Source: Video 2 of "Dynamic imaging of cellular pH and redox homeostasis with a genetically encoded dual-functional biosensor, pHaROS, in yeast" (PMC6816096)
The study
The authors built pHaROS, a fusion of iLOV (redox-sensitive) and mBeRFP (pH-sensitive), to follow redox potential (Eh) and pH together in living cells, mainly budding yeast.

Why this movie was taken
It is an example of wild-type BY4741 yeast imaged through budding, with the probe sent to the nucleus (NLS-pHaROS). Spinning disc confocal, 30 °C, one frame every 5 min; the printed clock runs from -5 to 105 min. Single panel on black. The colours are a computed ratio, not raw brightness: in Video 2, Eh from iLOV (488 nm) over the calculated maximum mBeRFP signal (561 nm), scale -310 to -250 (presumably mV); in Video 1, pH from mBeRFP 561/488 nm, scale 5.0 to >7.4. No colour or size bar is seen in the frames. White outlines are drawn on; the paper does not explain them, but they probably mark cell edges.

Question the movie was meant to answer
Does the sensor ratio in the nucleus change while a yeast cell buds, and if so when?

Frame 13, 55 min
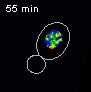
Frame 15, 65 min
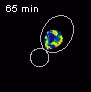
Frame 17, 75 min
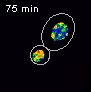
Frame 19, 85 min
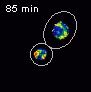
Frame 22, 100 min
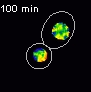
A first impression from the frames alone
The daughter lobe reads high from its first appearance, but the thin bridge beside it reads lowest, which argues against a simple dim-signal bias. Seen: at 70 min the lobe in the bud is mostly high, while the neck side of that lobe and the tapered tip of the mother's lobe are the low spots. The daughter's average stays above the mother's to 90 min, then matches it from 95. Inference: if weak signal alone pushed the ratio up in small structures, the bridge, probably the dimmest part, should also read high, and it does not. Fast nuclear movement between the two exposures could give a high leading end and a low trailing bridge at 70 min, but it does not easily explain a whole-nucleus excess over the next four frames. Established: protons and small thiols should equilibrate quickly through pores and a shared cytoplasm, so a lasting chemical difference would be surprising. It might reflect different cytosols in mother and daughter. Differences in sensor maturation or iLOV/mBeRFP stoichiometry between nuclei are another option.

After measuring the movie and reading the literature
New bud nucleus briefly reads alkaline, cause unsettled
In one dividing yeast cell the nucleus entering the bud reads more alkaline than its mother for about 20 minutes; the paper already reports the high start, the one other dividing cell filmed does not show it, and the low-reading bridge is too few pixels to explain anything.

When a yeast nucleus divides, one lobe is pushed through the neck into the bud. The first reader saw this lobe read high from the start while the thin bridge read low, and argued from the bridge that weak signal alone does not raise the ratio.

The tests that would settle the cause, raw channels and a pH-insensitive tandem, cannot be run on these files. The one independent repeat available went against the finding.

The observation holds in this cell. The movie is Video 1, the pH ratio. On a 0-1 hue scale the daughter exceeds the mother by 0.20, 0.37, 0.17, 0.13 and 0.24 at 70-90 min, then by 0.00, -0.02 and -0.03. Daughter-sized patches of mother nucleus reach this in 0-3.5% of draws. Whole-nucleus scatter is larger, however: the mother jumps by an SD of 0.15 between frames, so only the run of five and the 75 min value stand out. The bridge is a few dark pixels, some blended with the drawn outline.

The bridge argument is weak. Low patches as large or larger occur in 20 of the other 22 frames. In calibration cells clamped at pH 7.4-8.2 the rims are blue, so dim edges can read low at known pH. But I could not show an edge effect in this movie: the mother's edge is lower than its core in only 7 of 23 frames. The bridge neither supports nor excludes a dim-signal bias; the clamped rims and the low first lobe in Video 7 argue mildly against an upward one.

Is the excess chemistry? Across movies it appears in 1 of 2 dividing cells: in Video 7, an abnormal cell, the entering lobe starts lower and the mean difference over 15 frames is -0.01. Video 2 is the same cell in Eh, and its daughter is lower in 7 of 8 frames. Excess 561 nm signal in the daughter would raise pH and lower Eh together, but 70 min does not fit, the differences do not track (r = -0.04) and pixels mostly correlate positively. A measurement imbalance is my leading guess, no more. The calibration is nearly flat above pH 7, so plotted values of 7.0-7.5 rest on small ratio changes.

The paper already reports the high start: about 7.44 against 7.11 at 70 min, with at least 30 cells. Its trace then puts the daughter level at 75 min and lower at 80-90, which the movie colours do not show. Nearest independent work found the bud cortex more acidic (PMC4175738).

Verdict: a real display feature whose first part is published; its persistence is one cell, unreplicated and of unknown cause.

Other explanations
1. Real transient alkaline daughter nucleus (about 30% at 70 min, about 10% for the whole 70-90 min). For: the paper gives daughter pH about 7.67 at 70 min, falling by 80 min, in at least 30 cells (Fig. 6F). Against: its own trace has the daughter equal at 75 min and lower at 80-90; Video 7 disagrees; bud cortex was measured as more ACIDIC than the mother's (PMC4175738).
2. Motion between exposures (about 10% for the bridge; very low for the lasting excess). For: at 215 min in Video 7 both nuclei show the same side-to-side gradient. Against: at 70 min the slope along the axis is -0.004 per px in the mother and +0.023 in the daughter, no common along-axis shift; the across-axis slopes do share a sign (+0.014, +0.032), so a sideways offset is not excluded.
3. Bias pushing dim or small structures up (about 15%). Against: clamped rims read low; small lobes in Video 7 start low; no excess at 95-105 min although the daughter is still smaller. For: mother edges in this movie read slightly higher than cores in 16 of 23 frames, and at the strict threshold the 70 min excess vanishes.
4. iLOV/mBeRFP stoichiometry or maturation (about 15%, overlaps b). A fused chain limits it; untested.
5. Chance from frame-to-frame scatter of whole nuclei in one cell (about 20%): not excluded by the within-nucleus patch test.

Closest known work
PMC6816096 (source, opened): same movie; reports the 70 min daughter alkalization, not the bridge or an excess to 90 min. PMC4175738 (opened, passages) is the nearest independent paper: mother-bud pH difference of about 0.1-0.2 units, present before cytokinesis, bud more ACIDIC, cortical pHluorin, attributed to Pma1; opposite sign and cortical, not nuclear. PMC8418531 (opened, passages): false ratio gradients at thin, dim cell edges; different sensor. PMC9970877 (opened, opening passages only): nothing relevant in the part read. PMC8874555 (abstract only): Pma1 asymmetry screen. Left as new: only the 75-90 min excess in one cell, unreplicated.

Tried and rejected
General dim-edge-reads-low rule within Video 1: tested and failed (mother edge lower in 7 of 23 frames), though it holds in Video 2 (19 of 23 mother frames). Rim as cause of the daughter excess: core pixels alone give it in 5 of 5 frames. Along-axis shift between channels: slopes differ. Shared-561 error: expected pH/Eh anticorrelation absent by pixel, by frame and by size of difference. Threshold: stable at 30-80, not 120. Mottling within the nucleus: patch test.

